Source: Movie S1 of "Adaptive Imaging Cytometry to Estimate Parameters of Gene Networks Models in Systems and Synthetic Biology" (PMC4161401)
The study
The authors build a microscope control system, GenoSIGHT, that analyses images of living cells as they are recorded and uses the data to adjust the experiment. They test it on budding yeast (Saccharomyces cerevisiae) held in a microfluidic chamber with computer-controlled medium.

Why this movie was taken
It is an example of the conventional runs, with medium changes at preset times, used for comparison with the adaptive runs. The yeast carry a genomic copy of the yellow fluorescent protein Venus under the galactose-inducible GAL1 promoter. One field is shown: phase contrast (grey) with Venus fluorescence (apparently the yellow overlay). Printed labels give the medium: Raf, 2% raffinose (non-inducing); Gal, 2% galactose (inducing), from about -30 min; Gal+CHX, galactose plus 20 µg/ml cycloheximide, which blocks translation, from 0 min. Frames are about 5 min apart, from -91 to 238 min. Scale bar 10 µm.

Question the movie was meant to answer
How does Venus fluorescence in individual cells behave over time in each medium, and what does this say about how fast the protein matures?

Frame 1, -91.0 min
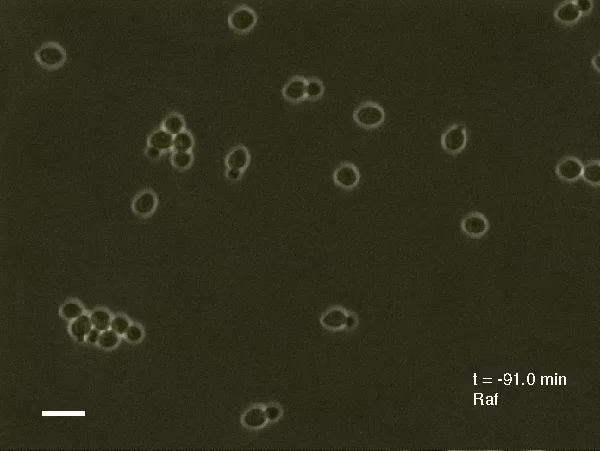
These budding yeast carry the Venus gene behind the GAL1 promoter, so each cell reports its own galactose switch. From other work, the activator Gal4 sits on this promoter but is held silent by Gal80. When galactose enters, Gal3 binds it and draws Gal80 away, and transcription begins. Raffinose neither induces nor strongly glucose-represses the genes, leaving the promoter off but poised.

A newly translated Venus chain is still dark: it must fold, then its chromophore must cyclise and be oxidised by oxygen. Fluorescence therefore lags behind synthesis. Galactose will start production, and cycloheximide will later stop ribosomes from making more. Any rise after the block should come mainly from Venus already made but still immature, so its time course reports maturation speed.

At -91 min, in raffinose, the promoter appears off: cell interiors are dark in phase contrast and show no Venus clearly above the faint overall background, in single cells and clusters alike. The population looks to be in active division and unsynchronised, since unbudded cells lie among mothers with small and large buds. The two compact clusters are probably relatives that stayed together after dividing. Growth matters here because, before the block, it will dilute stable Venus and share it with daughters.

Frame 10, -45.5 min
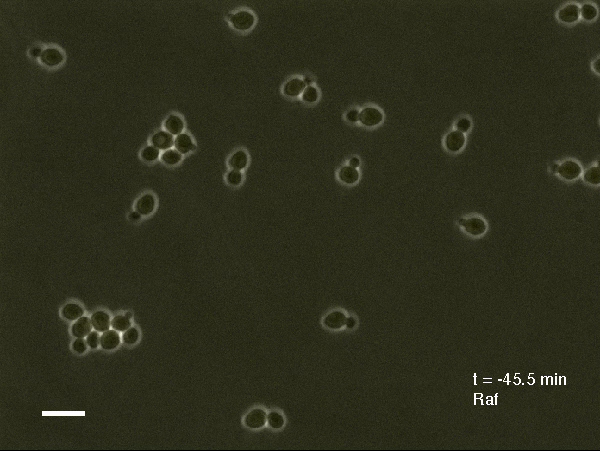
The yeast keep growing and starting new cell cycles on raffinose while the GAL1 promoter stays off. Most cells that were single and unbudded at -91 min now carry buds, which emerged one after another between about -80 and -45 min, confirming that the population is active and unsynchronised. Underneath, each cell has probably passed Start, where G1 cyclin–Cdk1 activity lets Cdc42 polarise actin and secretion to one site. Some buds reach roughly 3 µm within about 35 min, as the mother directs new wall and membrane into them.

In the upper pair, the daughter swings against its mother, suggesting they have divided, and a new bud then appears at their junction, as in the axial pattern typical of haploids. One small bud, on the lower central cell, hardly enlarges, so that cell may be delayed or arrested.

No cell gains clear Venus signal, so growth and budding alone do not raise the baseline before galactose.

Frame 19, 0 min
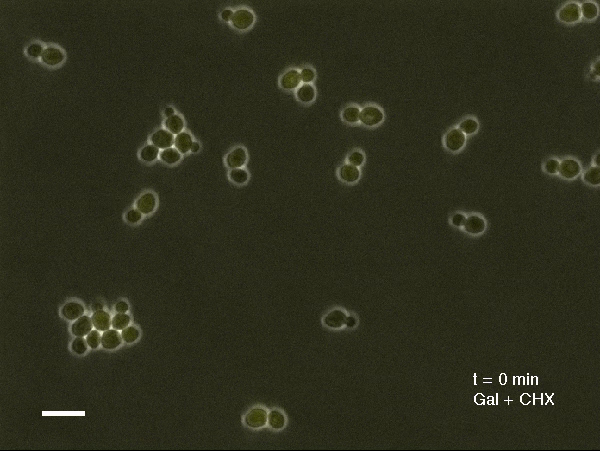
The yeast have switched on GAL1, and the first mature Venus is now appearing. Galactose arrived by about -30 min, yet cells stay nearly dark until roughly -10 min; by 0 min most have a faint signal through the cell body. That lag of 20 min or more must cover galactose uptake, release of Gal4 from Gal80, transcription, translation and chromophore maturation, so it cannot by itself give the maturation rate. Because Venus needs time to mature, what glows now was made earlier, and cells probably also hold a dark, immature pool as cycloheximide arrives.

Induction is broad but uneven: several mothers and much of the lower cluster are brighter, while the lower central cell stays dim. Its bud has still barely grown, so poor general biosynthesis may explain both. Small buds also look dimmer, partly because they are thinner.

Elsewhere buds enlarge and new ones emerge in both clusters, so growth continued through the sugar change.

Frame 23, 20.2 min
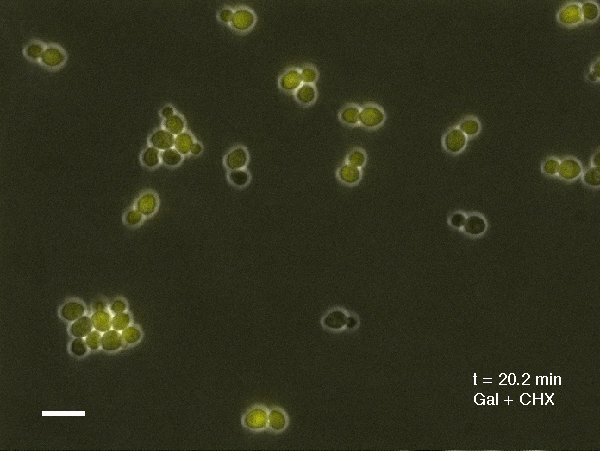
Venus made before the block is now maturing, so most cells brighten steadily although cycloheximide should be stalling their ribosomes at translocation. The signal has nearly doubled by 5 min and is still rising, with no plateau, at 20 min. Chromophore cyclisation and oxidation need no new translation, so they can draw on the dark pool.

The block does not stop growth at once. Buds already enlarging widen by another 0.2–0.5 µm, at close to their earlier pace, and slow only as 20 min approaches; no new ones clearly appear. They may be using up wall and membrane material already made, or translation may have persisted while the drug took hold. Some of the early Venus gain could therefore come from chains finished after 0 min, although the rise is fastest in the first 10 min and then slows, as expected once supply is cut. Dilution by this growth is small.

Cells differ in how much they gain, probably because they entered the block with different dark pools. The lower central cell and the budded cell to its upper right stay nearly dark, suggesting they had made little Venus. In one central pair only one cell brightens, suggesting the two no longer share cytoplasm and induced separately.

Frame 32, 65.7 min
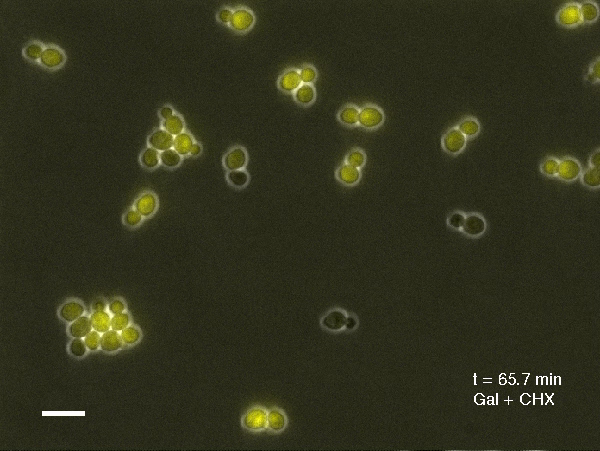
The dark Venus pool is running out, so maturation is slowing towards completion. Most induced cells brighten by ever smaller amounts until about 50 min, then change little through 65.7 min. That decelerating rise fits first-order maturation, in which each immature molecule has a constant chance of forming its chromophore and the gain shrinks as the pool empties. Substantial leaky translation would instead have kept adding signal. Dim cells level off too, so display saturation is an unlikely cause. Fitting the display brightness of individual cells gives half-times of mostly 15–20 min, but these are rough: display scaling is unknown, and a jump of about 12% in all cells at once near 50 min looks like an imaging step rather than chemistry.

Buds stop enlarging soon after 20 min and none appear, so the block has now taken hold and growth is not diluting Venus; the lack of an obvious fall suggests little degradation.

The lower central cell and the budded cell to its upper right remain nearly dark while neighbours in the same medium mature their Venus. This strengthens the view that they made little protein before the block, rather than maturing it unusually slowly. The final differences between cells therefore probably reflect mainly earlier synthesis.

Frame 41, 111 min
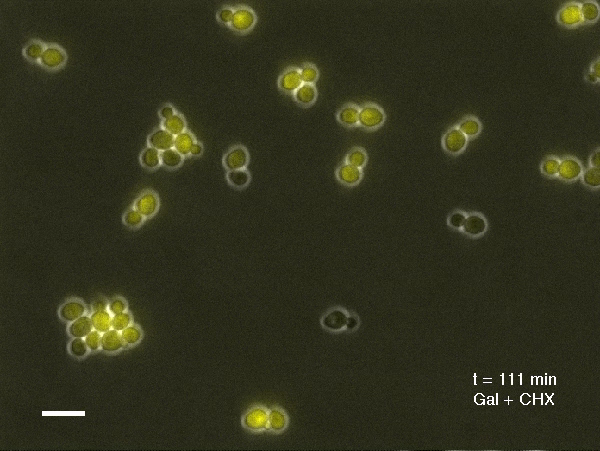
The induced cells now hold a nearly fixed stock of mature Venus. Their signal stays on a plateau from 65.7 to 111 min, with at most a slight dimming in some cells. After the earlier slowing rise, this suggests the dark pool is almost empty and most maturation finished within the first hour. The plateau also limits how much new Venus can be leaking past cycloheximide, although slow synthesis balanced by bleaching or degradation could look the same.

Established buds barely enlarge and no new ones appear, so dilution remains small and the translation block still holds back the cell cycle.

The lower central cell gains no Venus despite more than an hour of extra maturation time, so it probably made little before the block. The budded cell to its upper right and the dim partner in the central pair gain at most a trace, tiny beside the signal of their induced neighbours.

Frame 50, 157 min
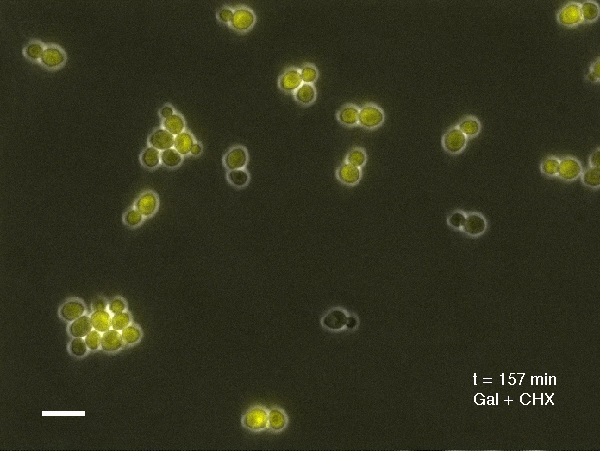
The yeast are in a nearly static state: translation remains blocked and the mature Venus they hold is long-lived. From 111 to 157 min the induced cells keep nearly the same signal, and the ranking of bright and dim cells is preserved, as expected if each cell simply retains what it made before the block. The plateau has now lasted roughly 100 min, longer than the rise itself, which strengthens the view that maturation was essentially complete within the first hour. A dimming of a few per cent is too small to separate bleaching or slow turnover from focus change.

Buds neither enlarge nor appear, so growth still cannot be diluting Venus.

The lower central cell stays flat, but the budded cell to its upper right and the dim partner in the central pair are creeping up very slowly. Their gain shows no sign of levelling, unlike the maturation seen in induced cells, so it is probably not the same process: a trickle of translation past the drug or rising autofluorescence would both fit. It is minute beside the induced signal, so low earlier synthesis remains the best explanation for their dimness. Intact outlines alone do not prove that any of these cells is viable.

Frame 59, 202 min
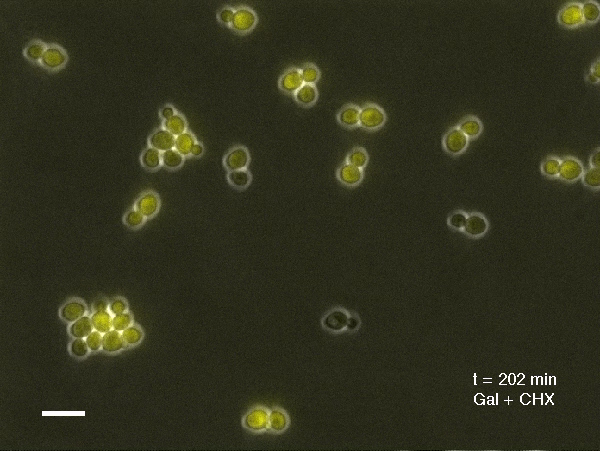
The yeast remain arrested, holding Venus made before the block. From 157 to 202 min no induced cell clearly gains signal, and most dim slightly: the typical cell has lost nearly a tenth of its plateau level since the first hour or so, and some of the brighter ones nearer a fifth, while the ranking is largely unchanged. The loss is real but slow. Photobleaching and gradual protein turnover could each cause it. So could a drift in cell pH, since long exposure to translation inhibitors can stress yeast and alter pH that affects fluorescence (PMC8938947). Growth is an unlikely cause, since buds neither enlarge nor appear after more than three hours in cycloheximide. A maturation fit would need a small loss term, but the early rise would still carry most of the information about rate.

The unequal central pair keeps its contrast, one cell moderately bright and its partner dim. Venus is small enough to diffuse through an open bud neck within seconds to minutes, so this lasting difference strengthens the view that their cytoplasms are separate. The lower central cell still gains nothing, and the budded cell to its upper right only creeps upward, which argues further against a large, unusually slow-maturing pool.

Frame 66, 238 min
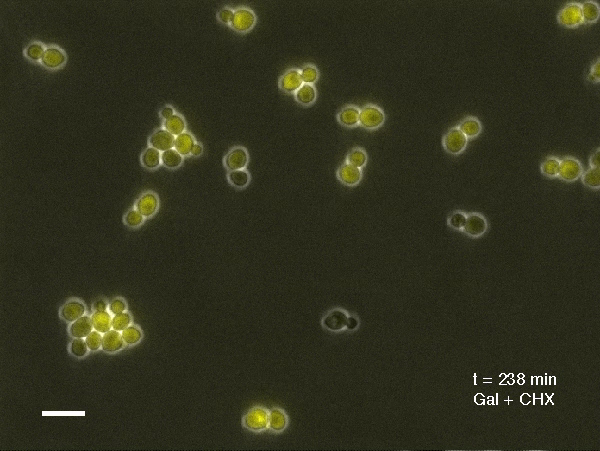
The yeast change little from 202 to 238 min: they stay arrested and keep most of the Venus they made before the block. Induced cells hold their ranking and dim by only another few per cent, leaving the typical cell about a tenth below its early plateau. Buds neither enlarge nor appear, so growth is still not diluting Venus. The lower central cell remains flat and nearly dark; the budded cell to its upper right and the central dim partner continue their very slow climb, which has lasted too long and too steadily to be ordinary maturation.

The plateau has now lasted about three hours, against a rise of roughly 50 min. Little Venus is therefore being lost, by degradation or bleaching, and the rise mainly reflects the dark pool maturing. If maturation is first order, the rise in individual cells suggests a half-time near 17 min, a rough figure because display brightness may not be linear and translation may have lingered after 0 min. It lies close to the 21 min (range 11.5–31) measured for monomeric Venus in budding yeast without an inhibitor (PMC8938947). Plateau height differs between cells because they probably made different amounts of Venus beforehand; it does not itself measure maturation speed.

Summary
In these yeast, galactose frees Gal4 from Gal80 (known from other work), turning on GAL1-driven Venus, which stays dark until its chromophore forms. In raffinose, from -91 to about -30 min, the cells grew and budded without clear Venus signal, so the promoter was off while biosynthesis was active. After galactose arrived, most cells stayed nearly dark until about -10 min and were faintly fluorescent by 0 min, a delay covering sugar sensing, expression and maturation.

Under cycloheximide, buds widened a further 0.2–0.5 µm before stopping soon after 20 min, and no new buds clearly appeared, as expected when translation is blocked but material already made is used up. Venus fluorescence kept rising, fastest in the first 10 min, slowed, and levelled off around 50 min. This fits a pool of dark Venus, made mostly earlier, maturing until it ran out. The plateau lasted to 238 min with a slow loss of about a tenth in the typical cell, so mature Venus was stable and hardly diluted. Plateau brightness varied widely, probably reflecting how much each cell made before the block.

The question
The movie answers partly. Individual cells show no clear Venus in raffinose (-91 min), a faint signal after about 30 min of galactose (0 min, roughly a sixth of the plateau), a marked rise under cycloheximide (20.2 and 65.7 min), then a lasting plateau (111 to 238 min). Because growth soon stops, the rise mainly reports maturation, which is largely complete within an hour. First-order fits to display brightness give a half-time near 17 min, mostly 15–20 min between cells, close to the 21 min reported for monomeric Venus in budding yeast (PMC8938947). The movie does not give a precise rate: that needs raw per-cell intensities, with allowance for bleaching, for translation continuing before the drug fully acted, and for an imaging step near 50 min. Plateau height does not measure maturation speed.

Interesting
1. Two budded cells stay nearly dark, but differ in history. The lower central cell's bud barely grew even in raffinose and its signal stays flat, suggesting general impairment. The other budded normally by 0 min and creeps upward for three hours without levelling, so delayed or failed GAL induction, with trace translation or rising autofluorescence, is likelier. The difference is clear, its causes uncertain. A constitutive second reporter, a viability dye and a GAL1-reporter-free strain would separate these.

2. In one central pair, one cell is moderately bright and its partner nearly dark from 65.7 to 238 min. The partner grew as a bud in raffinose and swung against its mother shortly before galactose, so they had probably divided; Venus should equalise through an open neck. Why only one induced strongly is unknown. Photobleaching one cell of such pairs, with a septin marker, would test separation.

3. Most daughters that had probably separated before or around galactose arrival, including those of the top right and bottom pairs, reach only about 0.4–0.6 of their mother's brightness, whereas several buds still attached at the block nearly match theirs. New daughters may induce more slowly or weakly, or simply be thinner; one daughter in the lower cluster matches its neighbour, so this is not a rule. I am fairly sure of the dimness, not the cause. Confocal concentration measurements against a constitutive red protein, with lineage tracking, would test it.

